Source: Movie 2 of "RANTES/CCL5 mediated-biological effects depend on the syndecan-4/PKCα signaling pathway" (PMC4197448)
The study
The authors express normal or mutated syndecan-4 in human umbilical vein endothelial cells (HUV-EC-C line), add RANTES/CCL5, and test migration, spreading, tube formation and signalling through the kinase PKCα.

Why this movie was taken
It follows syndecan-4 and PKCα together in a living cell. The cell was co-transfected with GFP-tagged syndecan-4 (green, left) and DsRed2-tagged PKCα (red, right); the two panels appear to show the same field in separate channels. The syndecan-4 is probably wild type; if this is Movie 3 it is the S179A mutant (serine 179 changed to alanine in the cytoplasmic tail). Live confocal microscopy, ×400, with 3 nM RANTES/CCL5 for 15 min. White arrows in the red panel were added by the authors to mark regions of interest. Frame interval, exact moment of addition and scale are not given.

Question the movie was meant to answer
Do the distributions of PKCα and syndecan-4, or the shape of the cell, change during RANTES/CCL5 treatment, and if so where and when?

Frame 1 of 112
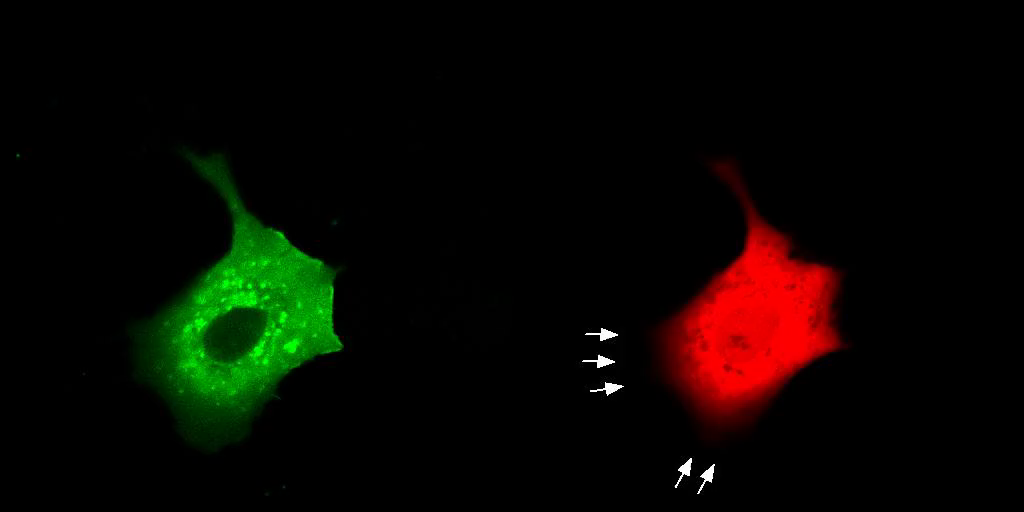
This endothelial cell carries two partners in one signalling route. Syndecan-4 spans the plasma membrane; its heparan sulfate chains can bind chemokines such as RANTES/CCL5, which also signals through G-protein-coupled receptors. In other work, its cytoplasmic tail, with PIP2, binds and activates PKCα, helping control adhesion, actin and migration, while phosphorylation of serine 179 weakens that coupling. The experiment asks whether the chemokine shifts either protein or reshapes the cell.

At the start the cell is spread and polygonal, with a long, narrow process and concave margins between pointed corners, as expected of edges under tension between adhesions. Syndecan-4-GFP spreads diffusely over the cell, lines the edge on one side, and crowds into bright puncta around a nucleus that excludes it. These are probably Golgi, endosomal or other secretory compartments, enlarged perhaps by overexpression. PKCα-DsRed2 looks mainly cytosolic, the pattern of an inactive pool: it fills the cell body, spares small vesicle-like spaces and shows no membrane rim, though near-saturated signal could hide one. The nuclear region is only slightly dimmer, with darker spots that may be nucleoli.

In the two lobes the arrows mark, away from the syndecan-4-lined edge, PKCα fades outward while syndecan-4 stays faintly visible. Thin cytoplasm would explain this, so it is the baseline for any later recruitment or protrusion.

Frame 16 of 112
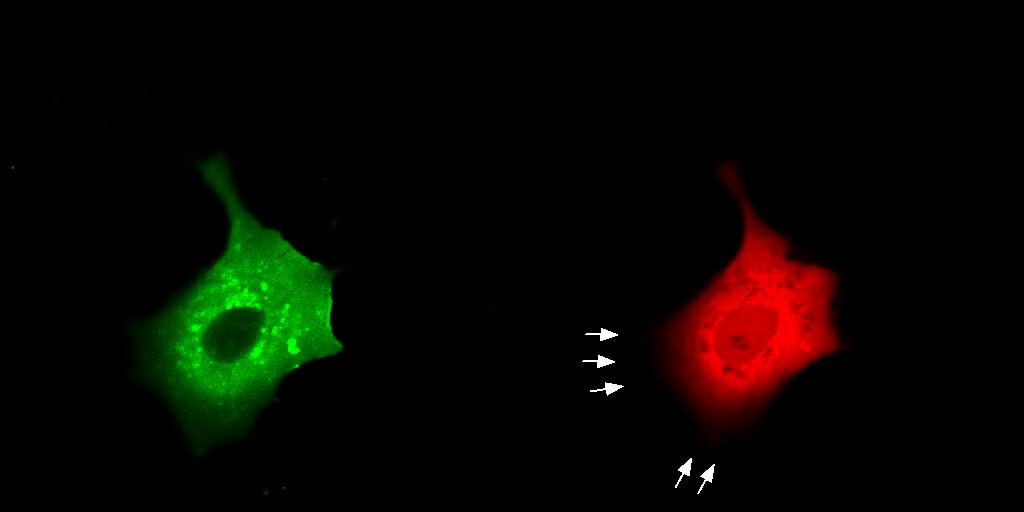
The cell trims its margins while PKCα stays largely cytosolic, with no clear recruitment to the membrane so far. Syndecan-4 outlines the change: the lower arrowed lobe goes from a broad, rounded front to a narrow point, mostly by about frame 11, and the forked tip of the long process draws in on its outer side. The rest of the outline holds. Local release of adhesions under actomyosin tension would explain this, but ordinary edge turnover would too, and without the time of addition it cannot be credited to RANTES/CCL5.

PKCα dims gradually across the whole cell, as bleaching or a slight focus drift would produce. With less saturation the nucleus now stands out as clearly poorer in PKCα than the cytoplasm, so its earlier near-equality was partly a display effect, not evidence of nuclear export. The syndecan-4 puncta rearrange and many small ones fade, probably through vesicle movement or focus drift, while the large cluster persists. Both arrowed lobes remain poor in PKCα.

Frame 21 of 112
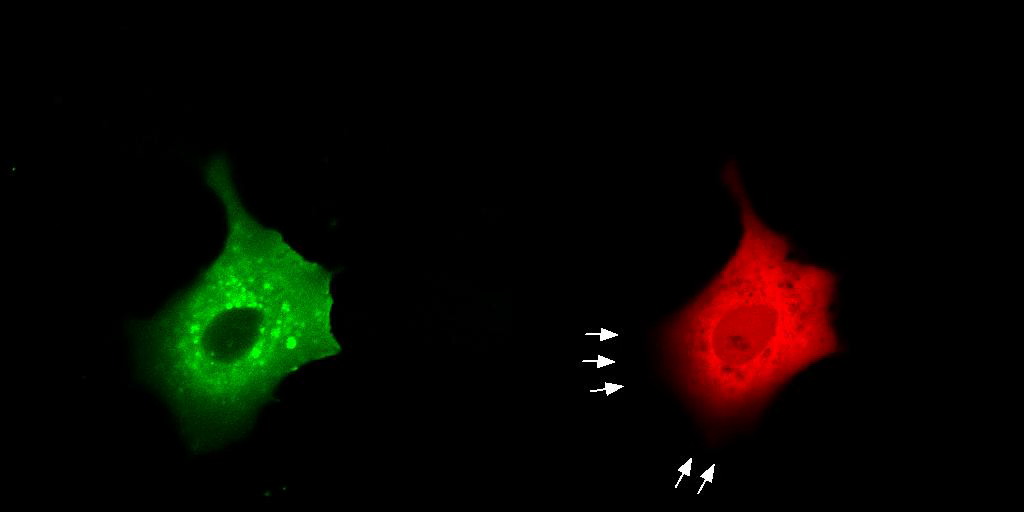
The cell mainly moves its internal membranes over this interval, while its outline and overall PKCα pattern hold. Syndecan-4 puncta keep changing places around the nucleus, and the large compartment beside it, bent into a hook at frame 16, rounds up into a compact body. Vesicles moving along the cytoskeleton, fusing or separating would do this, though a compartment turning or leaving the confocal plane would look similar. Ongoing trafficking alone does not show that RANTES/CCL5 has driven syndecan-4 internalisation.

PKCα remains cytosolic and poorer in the nucleus, without a membrane rim. A weak PKCα-channel excess does sit on the large syndecan-4 body, hooked with it at frame 16 and fainter but still present at frame 21; the ordinary puncta have none. PKCα held there, GFP bleed-through from a very bright body, or an overexpression aggregate could each explain it. The small spaces PKCα spares also shift, with darker ones appearing toward the syndecan-4-lined side, as expected if organelles displace cytosol.

The lower arrowed lobe stops retracting, its tip if anything slightly blunter, so the early trimming was a brief local adjustment rather than the start of whole-cell contraction. Both arrowed lobes still lack PKCα enrichment.

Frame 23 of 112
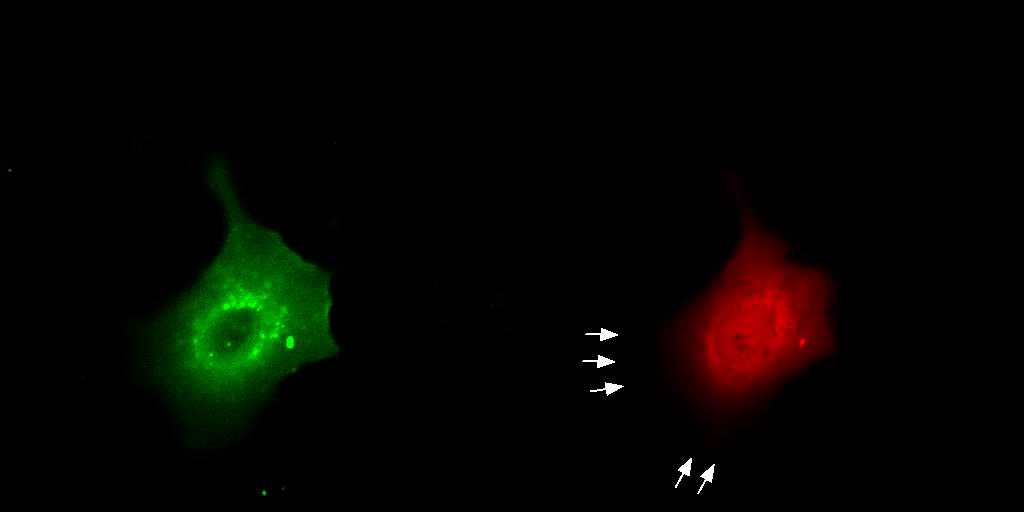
The cell holds its outline, but both proteins change abruptly together, from one acquired image to the next, so the confocal section has probably moved to another level of the cell. Syndecan-4 puncta now crowd closer around a smaller, hazier nuclear shadow, with a few lying within it, as expected near the top or bottom of the nucleus. PKCα loses about a third of its brightness throughout and its nuclear boundary blurs, probably because cytosol above or below the nucleus now contributes. This is not evidence of nuclear import or PKCα loss. A disturbance when RANTES/CCL5 was added could shift the focus, but that is a guess.

The compact PKCα-channel spot on the large syndecan-4 body, weak against the brighter cytosol before, now stands out clearly; the body itself looks elongated again. PKCα may be held on that compartment, but GFP bleed-through, autofluorescence or a protein aggregate could also explain it. PKCα still shows no membrane rim and no enrichment in the arrowed lobes.

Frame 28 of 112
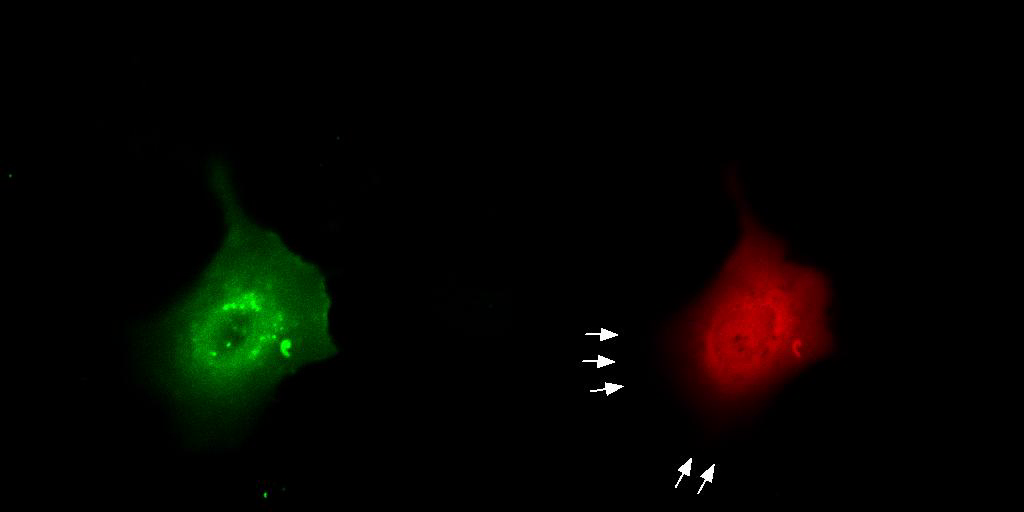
The large syndecan-4 compartment beside the nucleus reshapes while the cell outline holds: its compact oval lengthens across its former axis, then appears as a crescent open toward the syndecan-4-lined edge. A large vesicle deforming, a bending tubule, or a cup-shaped body turning through the optical section could each look like this.

The PKCα-channel spot follows the same sequence and becomes a matching hook, so both signals come from one structure, not a chance overlap. PKCα held on its membrane would fit, but so would GFP bleed-through, autofluorescence or co-aggregated overexpressed proteins. The perinuclear syndecan-4 puncta have no clear PKCα counterpart, but the body may be far brighter than its saturated signal shows, so bleed-through remains possible.

Several of those puncta fade or regroup, leaving a tighter cluster along one side of the nucleus, through trafficking or continued focus drift. The rest of PKCα stays cytosolic, without a membrane rim or enrichment in the arrowed lobes.

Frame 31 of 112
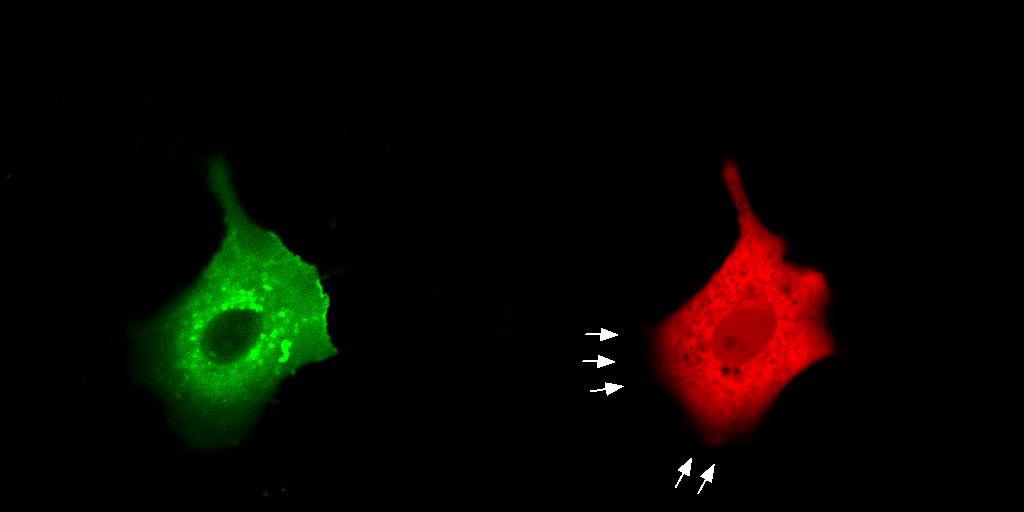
The cell comes back into a mid-level optical section, and PKCα returns as a bright cytosolic pool. Between one acquired image and the next its signal rises everywhere, including the long process, the nuclear boundary sharpens in both channels, and many vesicle-sized spaces without PKCα reappear. So abrupt a recovery argues for refocusing, perhaps with a gain change, rather than PKCα synthesis or nuclear export. Recovery is incomplete around and inside the nucleus, where PKCα stays about 6 and 12 per cent below frame 21, so some bleaching may lie beneath the focus change.

PKCα now reaches further into both arrowed lobes but still tapers at their margins, without a membrane rim. Because the whole cell brightened, this is not evidence of recruitment.

The large syndecan-4 compartment changes from a crescent to an S-shape, so it is still deforming or turning. Its PKCα-channel excess is gone, although its syndecan-4 stays just as bright and the cytosol around it is no longer saturated. Bleed-through should have persisted unless the body's displacement of bright cytosol offset it, so this weakens, but does not exclude, that explanation. Fine syndecan-4 threads project beyond the lined edge and may be filopodia or retraction fibres, perhaps only now in focus. The main outline otherwise holds.

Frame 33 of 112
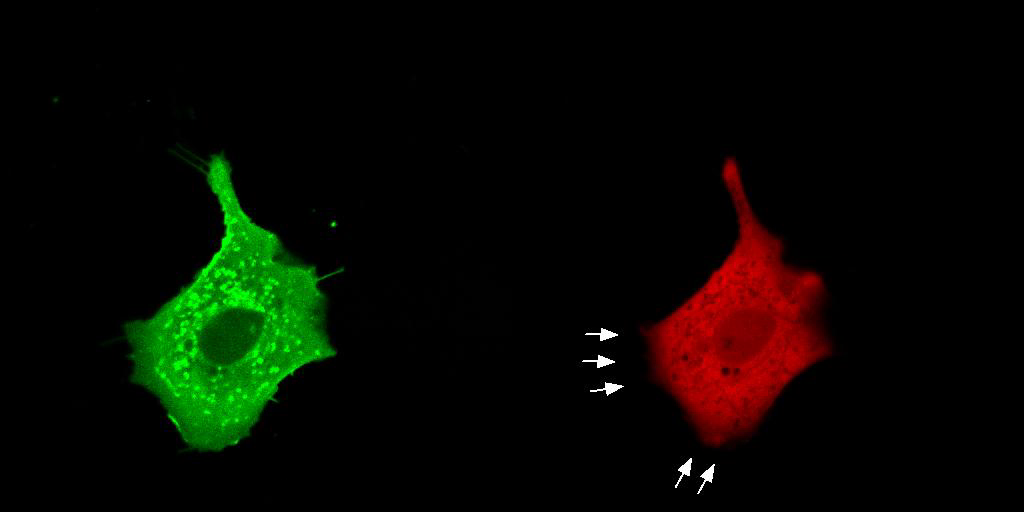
The cell is probably now sectioned nearer the substrate, revealing syndecan-4 in its thin, spread margins rather than newly delivered there. From one acquired image to the next, both arrowed lobes gain sharp, angular syndecan-4 outlines, straight threads appear at the long process and margins, the bright rim on the opposite side fades, and the S-shaped body disappears. That rim may have been a raised fold above this plane. Short syndecan-4 streaks by the lower lobe could be adhesions or edge folds, and the threads filopodia or retraction fibres.

Many syndecan-4 puncta, some ring-like, now fill the cytoplasm, consistent with endosomal or secretory vesicles. So sudden a spread cannot be taken as chemokine-driven internalisation.

PKCα moves the other way, dimming by about a fifth in nucleus and cytoplasm while syndecan-4 brightens by about 30 per cent, as expected if a thinner layer of cytosol and more basal membrane now fill the section. It stays cytosolic, reaches the tip of the long process and, faintly, the side lobe's upper corner, without a rim or matching puncta. The lower lobe is broad in syndecan-4, so its earlier narrowing, by frame 16, may have been partly a focus effect.

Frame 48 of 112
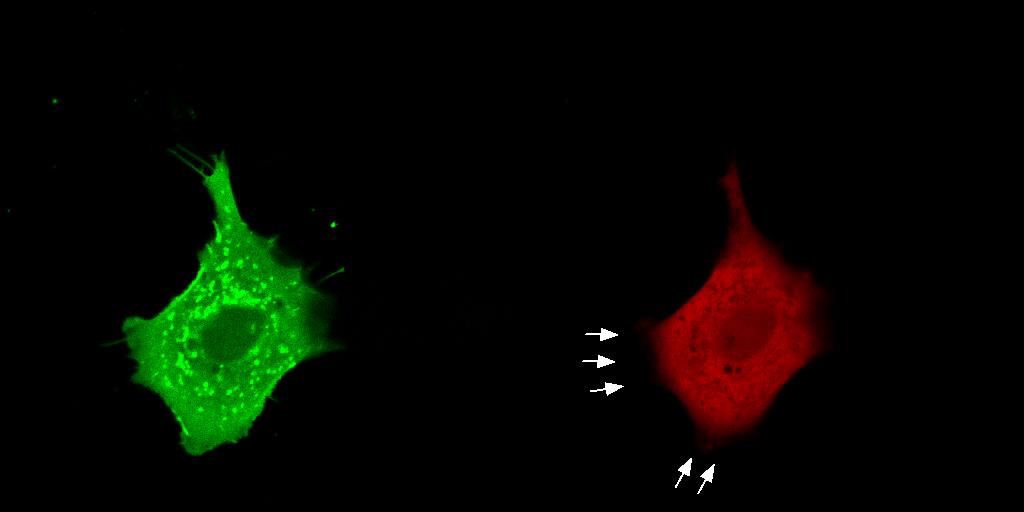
The cell keeps its main shape while its substrate-level margins remodel, and PKCα barely follows syndecan-4 into them. Syndecan-4 marks a small advance at the outer corner of the lower arrowed lobe and a rounded knob at the side lobe's upper corner. Short spikes also sharpen along the concave edge below the long process. These may be small protrusions and filopodia, or retraction fibres and adhesion sites coming into focus. The streak beside the lower lobe lengthens by frame 38, then shortens, as a turning-over adhesion or edge fold might.

PKCα dims gradually and recedes from both arrowed lobes and the long process, although syndecan-4 still fills them; only a faint trace of it accompanies the new knob. A section drifting lower through thin cytoplasm, with some bleaching, could explain the recession; true redistribution cannot be excluded. No PKCα rim marks the membrane. The far margin blurs in both channels, probably because it lies above the plane. Syndecan-4 puncta keep regrouping around the nucleus without matching PKCα.

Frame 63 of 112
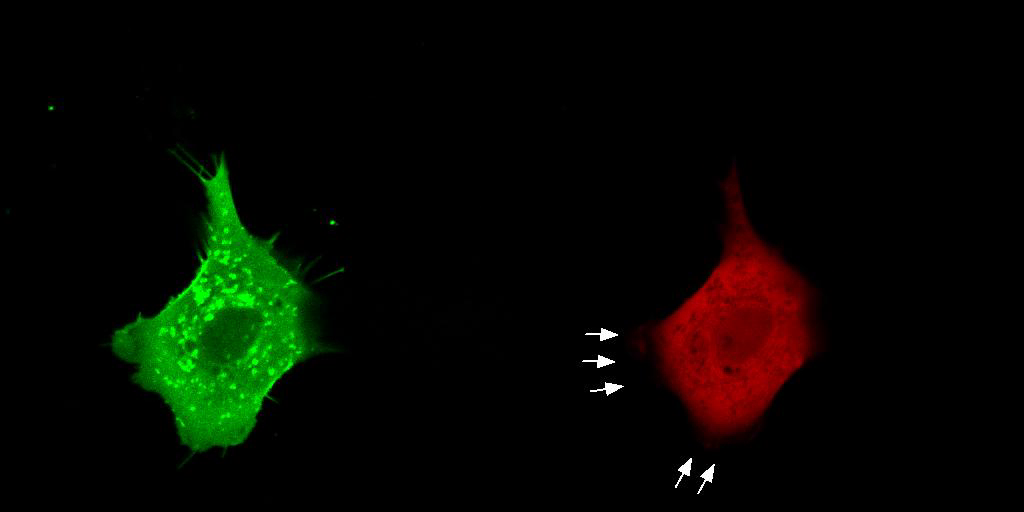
The cell is now remodelling its margin in opposite directions at two places: it advances at the side lobe and withdraws at the lower one. The side lobe's rounded knob first becomes angular with a syndecan-4-rich edge, by frame 58 pushes a point along the thread already projecting there, then fills out into a broad, rounded lobe. That sequence suggests a small lamellipodium, probably actin-driven, spreading over an existing anchor. The outer corner of the lower lobe retreats and blunts, leaving a fine thread, and longer spikes trail where the edge by the base of the long process draws inward. This favours retraction fibres over filopodia for these threads.

PKCα-channel signal faintly traces the knob's syndecan-4-rich edge at about frames 53 to 58, then spreads as a weak patch through the lobe by frame 63, still only about a third as bright as the cell body. Cytosol flowing into a thin, folded lobe would do this; brief recruitment of PKCα to the edge membrane is possible. It stays cytosolic elsewhere. Syndecan-4 puncta gather into larger clumps beside the nucleus, through clustering or fusion, again without matching PKCα. Without an untreated comparison, this turnover cannot be assigned to RANTES/CCL5.

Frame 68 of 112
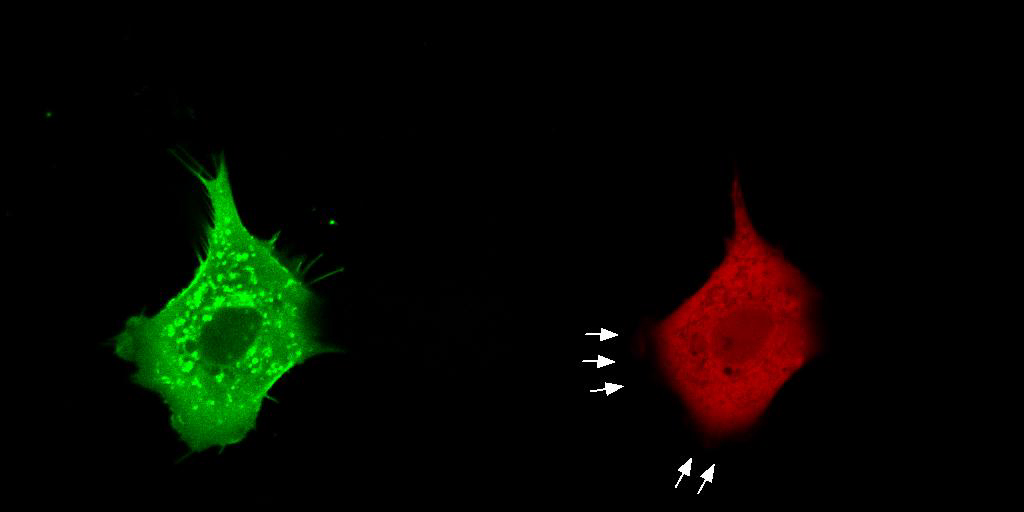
The cell does not sustain the side lobe's advance. Its rounded front shrinks by frame 66 and becomes notched and uneven by frame 68, as a small lamellipodium would when it ruffles or partly collapses. PKCα's faint signal there wanes too, even as it brightens slightly in the cell body, so PKCα is not building up in the lobe. Thinning cytoplasm could account for the loss.

The long process narrows in PKCα, and short syndecan-4 threads line its inner flank, supporting continued edge withdrawal that leaves retraction fibres. The lower lobe's margin gains small bumps and a brief syndecan-4-rich streak at frame 66, probably a ruffle or fold.

The nuclear shadow widens and deepens in syndecan-4, as a slight shift toward mid-nucleus would produce, while the nucleus keeps the same share of PKCα, about 0.8 of the surrounding cytoplasm, so there is no sign of export. Syndecan-4 puncta break up their larger clumps and some border dark, vacuole-like spaces beside the nucleus, so the earlier clumping was probably reversible clustering rather than fusion. PKCα shows no matching puncta or rim.

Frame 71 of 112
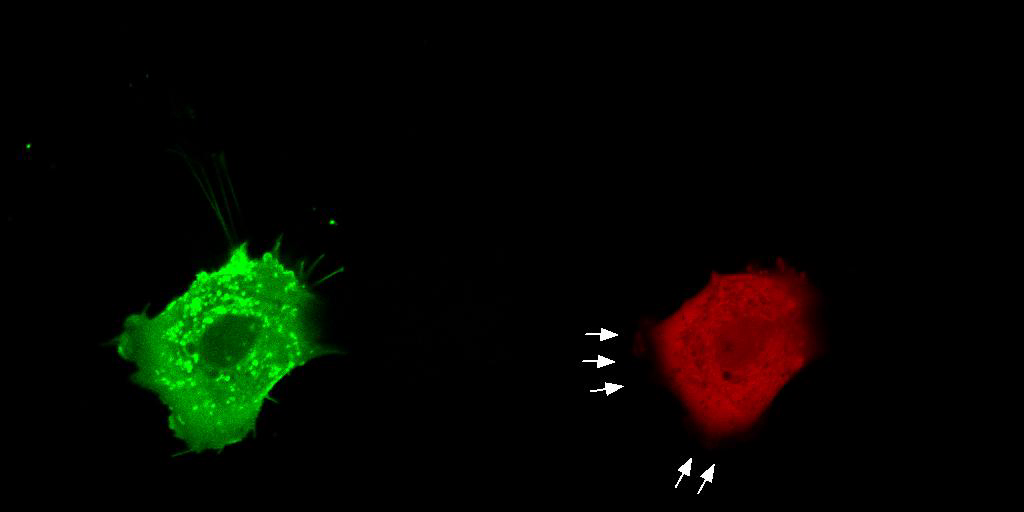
The cell abruptly withdraws its long process, the largest shape change so far. Between two consecutive acquired images, about 20 s apart if the file's 45 distinct images span the 15-min treatment, the process collapses to a short stump and the cell's spread area falls by about a tenth. Thin syndecan-4-bearing threads are left fanning toward its former tips; they are almost certainly retraction fibres, membrane tethers still stuck to the substrate. The opposite margins stay in place while the nucleus shifts slightly away from the lost process, so this is real local recoil rather than a focus change. Adhesions near the tip probably gave way under actomyosin tension, as in the tail release of migrating cells.

Syndecan-4 brightens in the stump, and its puncta from the base of the process crowd toward the nucleus. Small rounded bumps along the slackened edge appear in both channels, probably folds or blebs of excess membrane. Membrane piling up would explain the syndecan-4 concentration; PKCα shows no matching enrichment in the stump, and its signal dims slightly overall. The arrowed lobes barely change, so this is not whole-cell contraction, nor can it be assigned to RANTES/CCL5.

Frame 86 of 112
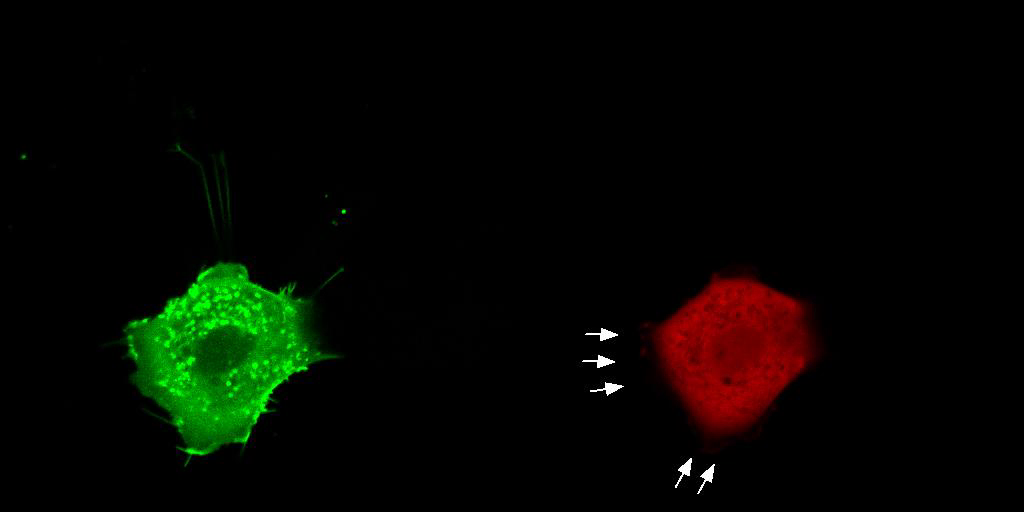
The cell goes on recoiling for a while after losing its long process, then begins to protrude from the same site. Its spread area falls a further 8 per cent by about frame 78 and then steadies, and the nucleus settles at least a fifth of its own diameter from where it lay before the retraction, on the side away from the lost process. Release of a load-bearing attachment would shift the balance of tension this way. The bumps and syndecan-4 spikes on the neighbouring edge shorten and mostly vanish by frame 78. The stump flattens by frame 73, and its dense syndecan-4 patch persists to about frame 76 before breaking into separate puncta, as folded membrane being smoothed out or internalised would. From frame 81 a small knob grows there, becoming by frame 86 a smooth, rounded lobe nearly free of puncta and only faint in PKCα, probably a small actin-driven lamellipodium; the retraction fibres stay anchored beyond it.

The side lobe's tip gains a syndecan-4-rich edge from frame 73, and the lower lobe gains one by frame 83, suggesting ruffles or folds. PKCα-channel spots follow the side lobe's edge, clearest around frames 76 to 81, but the equally bright syndecan-4 edge of the lower lobe and the interior puncta carry none. GFP bleed-through is therefore unlikely, leaving local recruitment or cytosol trapped in a thicker ruffle. Most PKCα remains cytosolic, and a link to RANTES/CCL5 remains unproven.

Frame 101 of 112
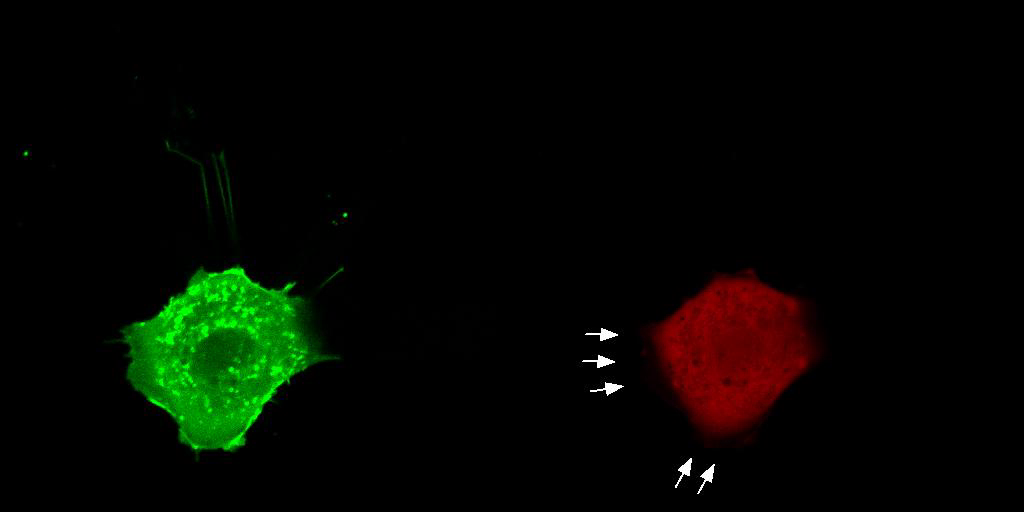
The cell does not turn its new lobe at the old process site into sustained advance. The lobe's edge gains syndecan-4, and by frame 91 its tip notches and curls; it then settles into a low, broad cap with a small point at its flank. A lamellipodium that ruffles backward instead of gripping the substrate would do this. PKCα faintly outlines the curl; cytosol trapped in folded membrane or brief recruitment could account for it, bleed-through less readily, since other equally bright syndecan-4 edges lack it.

The lower lobe loses its pointed outer corner and becomes blunt, with syndecan-4 concentrated at two corners, while the margin between the arrowed lobes fills out slightly toward a neighbouring thread and gains a syndecan-4-rich border. The cell is therefore still trading small gains and losses around its edge.

PKCα dims by about a fifth around the nucleus but only about a tenth inside it, so the nuclear boundary fades, while syndecan-4 does not dim at all. Bleaching may contribute but should not lower the two regions unequally; thinner cytosol in the section or slow exchange of PKCα with the nucleus could add to it. PKCα's spots at the side lobe fade after about frame 93, so any recruitment there was not lasting. Syndecan-4 puncta briefly ring a dark space beside the nucleus, then regroup.

